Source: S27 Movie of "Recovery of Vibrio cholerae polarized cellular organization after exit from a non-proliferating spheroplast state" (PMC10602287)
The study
V. cholerae, normally a curved rod, turns into non-proliferating, wall-deficient spherical cells (spheroplasts) when incubated with L-arabinose. The authors wash the L-arabinose away and follow single cells by live video-microscopy, testing what cell-wall synthesis, division, chromosome and polarity factors do afterwards.

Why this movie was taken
It belongs to the tests of HubP, a polar transmembrane protein that recruits the chromosome partition protein ParA1 and chemotaxis and motility factors to the cell pole. The cells are N16961 derivatives lacking hubP (ΔhubP, strain EGV75), previously treated with L-arabinose, then placed without it on an M9 minimal medium agarose pad at 30°C. The view is a single grey-scale bright-field panel, with no fluorescent marker; each image is reconstructed from a stack of 32 focal planes. One frame was taken every 5 min; the file has 60 frames. No clock or scale bar is evident in the frames supplied.

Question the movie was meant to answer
Without HubP, what happens to the shape, growth and division of a spherical cell after L-arabinose is removed, and where on its surface do any changes in outline arise?

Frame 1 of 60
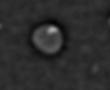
This single ΔhubP *V. cholerae* cell is a wall-deficient spheroplast, held by its membranes and whatever peptidoglycan remains. In a normal curved rod, the peptidoglycan sacculus carries turgor and stores shape: MreB-guided synthesis lengthens the side wall, CrvA in the periplasm bends it, and FtsZ directs septum building at midcell. Each division leaves two new poles, where HubP normally gathers ParA1, which anchors the chromosome 1 origin, along with chemotaxis and motility factors.

A sphere has no obvious long axis, midcell or pole. With L-arabinose gone, the cell would have to rebuild its wall and choose a growth direction without a template. The experiment asks whether HubP is needed for that choice, or whether wall synthesis and division can set an axis alone.

For now the cell shows no rod axis, constriction or outgrowth. The contrast comes mainly from the dense cytoplasm. In spheroplasts of this study that carry a periplasmic mCherry, much of the periplasm is a swollen crescent on one side, almost invisible in bright field, so the outline seen here may not be the whole cell. That outline is rounded but slightly angular, perhaps because of patchy residual wall. One compact, strongly contrasting region lies against the envelope. It could be condensed cytoplasm, an inclusion or a local envelope structure; without a marker its identity is open.

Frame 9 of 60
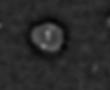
The spheroplast is reorganising its interior before it visibly regrows: over about 40 min it forms no bulge, rod axis or constriction, although its projected area creeps up by about 6%. The compact body beside the envelope draws out into a bar reaching inward, changes orientation within minutes, and appears as separate spots by about 30 min. One spot now lies near the opposite envelope, with an elongated one deeper inside. Rolling of the cell could contribute, but wouldn't alone explain one body becoming several.

So this material is mobile and deformable. It might be a membrane-bound compartment being remodelled, or aggregated material dispersing; nothing here shows it is chromosome or division machinery.

The outline has become slightly more angular, with flatter stretches between rounded corners. Uneven wall rebuilding would probably do this, but the change is too small to indicate a growth site or test HubP's role.

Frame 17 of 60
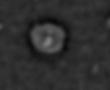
The spheroplast is growing slowly, but still without a rod axis. Over these 40 min its projected area rises steadily by about a tenth, mostly by broadening, and its shoulders stand out more, with a shallow flattening between one shoulder and the crown. New envelope is probably being added over much of the surface, with local differences in wall stiffness producing the corners. Swelling or flattening against the agarose could look similar.

On the side opposite the crown, a faint, pointed cap now shows just outside the dense body, where the surrounding dark rim is weaker and broader than elsewhere. It is probably a swollen pocket of periplasm under the outer membrane, as periplasmic mCherry shows in other spheroplasts of this study. If so, the cell already has one side that differs from the rest. No outgrowth or constriction has formed, so neither a new pole nor a need for HubP can be inferred.

The internal bodies keep moving: one slides along the envelope while another lies deeper, they come together, reappear apart, then show as one elongated body. These reversals argue against progressive dispersal; mobile bodies repeatedly touching, or overlapping in projection, fit better. The outline's corners largely hold their positions meanwhile, so the contents probably move relative to the envelope rather than the whole cell rolling.

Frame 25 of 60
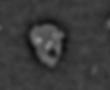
The ΔhubP cell has broken symmetry: on the side of the faint cap, the cytoplasm is probably growing around the swollen periplasm and engulfing it. That side stays rounded for the first 5 min, then flattens between two corners. Over the next 10 min the corners lengthen into prongs flanking a notch, and within another 10 min their tips converge around a round, dark gap, the rim closing last. The opposite crown hardly changes, and the body is now nearly half again as long. In other cells of this study, periplasmic mCherry fills just such a notch and gap while a cytoplasmic marker fills the prongs. Here nothing is labelled, so the gap's content is inferred from that match. Wall synthesis has probably restarted, with the prongs advancing beneath an outer membrane that already spans the pocket.

A shoulder corner also becomes a small knob, so growth is not confined to the engulfing side. Localised outgrowth therefore doesn't require HubP here, though an orderly rod axis has not emerged and no division is visible. The internal bodies separate, one against the flank and one extending toward the gap; whether they guide the outgrowth is unknown.

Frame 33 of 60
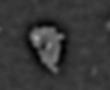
The ΔhubP cell completes and then undoes its enclosure of the presumed periplasm, while its outgrowths sharpen. The rim seals within 5 min, leaving a round dark gap inside the cytoplasm. The gap stays distinct for about 20 min, shrinks, and is gone by 35 min, when a smaller dark area appears beside the flank body and soon reaches the outside. The cytoplasm has probably filled the hole by pushing the periplasmic fluid out. In a sibling cell with both compartments marked, the cytoplasm fills the same kind of hole while the periplasm slides out along tip and flank. Whether the flank area holds that displaced fluid or is a new fold isn't resolved.

Overall length rises by only about a tenth, and the main body looks no bulkier. The tapered end draws out into a thin, oblique prong, mostly within the first 15 min. The shoulder knob gains a neck and becomes a short stalk, and the crown flattens into corners. Wall synthesis is probably confined to small patches, while stiffer wall holds the regions between them.

Two separate, differently directed protrusions show that HubP is dispensable for outgrowth, but there is still no rod or division.

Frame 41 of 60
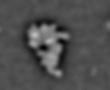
The ΔhubP cell is now growing at many sites at once, converting its angular surface into lobes and branches. The shoulder stalk is the clearest case: it roughly doubles in length at nearly constant width, so wall synthesis probably now holds its diameter while extending it, a locally rod-like mode of growth. In *Bacillus subtilis*, spheres likewise regenerate rods from small bulges, with MreB motion oriented within the bulge [PMC5854468]. The tapered end lengthens more slowly, its tip swelling and bending sideways. In the second half of the interval, the crown and flank divide into rounded lobes separated by notches, probably where stiffer or slower-growing wall lags behind.

The dark area beside the flank body deepens within 15 min, then widens and persists. A narrow channel joins it to the outside from early in the interval, so it is a recess between lobes of cytoplasm rather than a sealed hole. The recess may still be covered by outer membrane and hold displaced periplasm, which bright field can't show. Indentations on both flanks near its level suggest a waist, but the halves remain joined, so this isn't evidence of division. Without HubP, the cell can form and extend branches but has not settled on one axis.

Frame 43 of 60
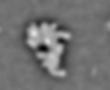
The ΔhubP cell keeps extending branches rather than enlarging its main body, and the fastest growth has shifted to the bent tip. Over these 10 min that tip lengthens steadily sideways at nearly constant width, about twice as far as the shoulder stalk, while the cell's overall length hardly changes. The branches therefore elongate at their own rates. Wall synthesis is probably now holding the tip's diameter as well, making it a second locally rod-like branch pointing along its own axis.

The flank lobe beyond the dark recess pushes outward into a blunt stub, and the notches between crown lobes deepen slightly. The recess widens between this stub and the neighbouring lobe, still joined to the outside by a narrow channel, as diverging branches would make it. Whether it also holds displaced periplasm can't be told without a marker. A broad bridge still joins the two halves, so the recess isn't evidence of division. Without HubP, several growth sites remain active at once.

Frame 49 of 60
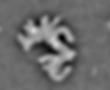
The ΔhubP cell is turning its remaining body into a network of tubes. Over 30 min the bridge between its halves lengthens and narrows toward branch width, pushing an elbow outward, while the crown lobes become fingers and the flank lobe forks. Because the bridge elongates between existing branches, growth isn't limited to tips; MreB-guided side-wall insertion would explain this, with each segment holding its own diameter.

The recess widens into a broad cleft as the branches diverge. By the end a thin, faint line spans its mouth from the forked lobe to the opposite branch. This is probably outer membrane stretched over a remaining pocket of periplasm. In a sibling cell with periplasmic mCherry, the expelled periplasm sits in the same kind of recess as a faint, rounded sac. So the cleft separates branches of cytoplasm but may still lie within one outer membrane.

The stalk and bent tip lengthen into opposing hooks. Faster wall insertion along their outer sides, perhaps helped by CrvA, could curve them, but bending against the agarose is also possible. One compact body brightens in the bridge, then becomes fainter and elongated along it. The halves remain joined without a pinch: without HubP, the cell restores tubular growth but neither a single axis nor, so far, division.

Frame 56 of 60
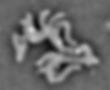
The ΔhubP cell is lengthening its tubes faster than they can spread apart, so they fold and run into one another. The bridge contributes most: over 35 min its elbow is driven steadily outward, buckling into a kinked, hairpin-like loop with a pointed tip. Growth along both limbs, probably side-wall insertion, would do this. The two hooks lengthen until their tips meet the loop, then deflect outward along it and show gaps again, so they touched rather than fused. Contact therefore shapes at least these late bends, favouring mechanics over CrvA.

The faint line across the cleft persists for about 20 min, moving outward with the branches it joins, then can no longer be traced. The presumed outer-membrane sac may have collapsed, detached or simply lost contrast.

The bridge's compact body resolves into two: one stays in the upper limb, the other travels toward the kink. Their separation could reflect tube elongation, and isn't evidence of chromosome segregation.

The forked flank lobe shifts outward, leaving a thin, faint link to the crown. This is the best candidate for a division site so far, but stretching or a twist out of focus could also explain it, and separation isn't established.

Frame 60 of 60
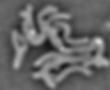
The ΔhubP cell is probably beginning to divide while its tubes keep lengthening. The hook farthest from the crown was continuous around its elbow; over 20 min a notch forms there, sharpens in the last 10 min, and leaves a narrow cleft before a curved, rod-like segment. At the end, the loop's lower limb also shows two offset ends beside its broad tip, as if separated pieces were sliding past each other. FtsZ-directed septation would explain both, though buckling or overlap could mimic a break and cytoplasmic separation can't be seen. These sites are stronger division candidates than the flank lobe's unresolved link.

Growth drives the loop further outward, while both hooks extend and bend around it, supporting contact as the cause. The travelling compact body reaches the loop's apex and brightens; its role remains unknown. HubP is therefore dispensable for multiple outgrowths and tubular growth, and probably for division. The cell never settles on one axis, but neither do the HubP⁺ cells filmed in this study, which also branch from several sites before yielding rods, so branching can't be put down to HubP loss.

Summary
A *V. cholerae* rod stores its shape in peptidoglycan: side-wall synthesis lengthens it at fixed width, and FtsZ-directed septation divides it. This ΔhubP spheroplast starts without a rod axis. For about 80 min it stays compact, growing by roughly a sixth in area and becoming angular while internal bodies move. From about 90 to 120 min, the cytoplasm advances as two prongs around a dark pocket on one side, while a knob forms on a shoulder. The pocket closes into a hole, then fills by about 155 min. This closely matches the periplasmic engulfment seen with markers in sibling movies S1 and S5, so the pocket is probably swollen periplasm, later squeezed out. By 200 min the knob is a stalk, the opposite end is a bent branch, and the crown is lobed; local wall synthesis between stiffer patches probably explains this. By 240 min much of the body has become tubes, with the bridge between its halves also lengthening. By 295 min the tubes have grown much longer, folding and bending against one another. A cleft at one hook's elbow and offset ends in a loop limb suggest the first divisions. Periplasm, wall insertion and septation are inferred, since nothing is labelled.

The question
The movie answers most of the question. Without HubP, this cell regrows: it first becomes angular (frame 17), then engulfs a pocket on one side while a shoulder grows out (frame 25), then branches across crown and flanks (frames 41 and 49). Changes in outline therefore arise at several separate places, beginning on the side of the presumed periplasmic pocket, and HubP isn't required for engulfment, outgrowth or tubular growth. HubP⁺ cells in S1, S9 and S28 also branch from several sites, and S28 shows a notch opening away from the HubP-sfGFP foci. Many outgrowths are thus part of ordinary recovery rather than a ΔhubP defect. Division is probable but unproven: frame 60 shows a cleft before a curved, rod-like segment, yet overlap could mimic it and cytoplasmic separation is invisible. The cell never recovers a single rod axis within 295 min. Single cells can't show whether HubP affects the number, position or timing of outgrowths.

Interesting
1. The first outgrowth follows the presumed periplasmic pocket, and a faint line later spans the cleft beside it, as if one outer membrane still covered both branches. The pocket may choose the first growth site by leaving room under the outer membrane. The shape match is strong, the cause a guess. Periplasmic and outer-membrane markers in ΔhubP, with many cells scored for where prongs start, would test it.

2. Outgrowths from very different lobes have fairly similar widths by 240 min, while the crown stays about twice as broad. The rod machinery may set diameter locally, as in *Bacillus subtilis*, where bulge width predicts rod width [PMC5854468]. I'm fairly confident of the pattern, less of the cause. Tracking MreB and fluorescent D-amino acids, with and without the MreB inhibitor A22, would test it.

3. Candidate divisions appear here only after the body has thinned into tubes, but in the HubP⁺ cell of S9 a septum-like line crosses a still-broad body. A narrow diameter therefore seems unnecessary; time to recover, or the absence of an engulfed pocket, may matter more. This is a guess from two cells. FtsZ and cytoplasmic reporters could relate ring closure to local width, with photobleaching to test whether segments still share cytoplasm.

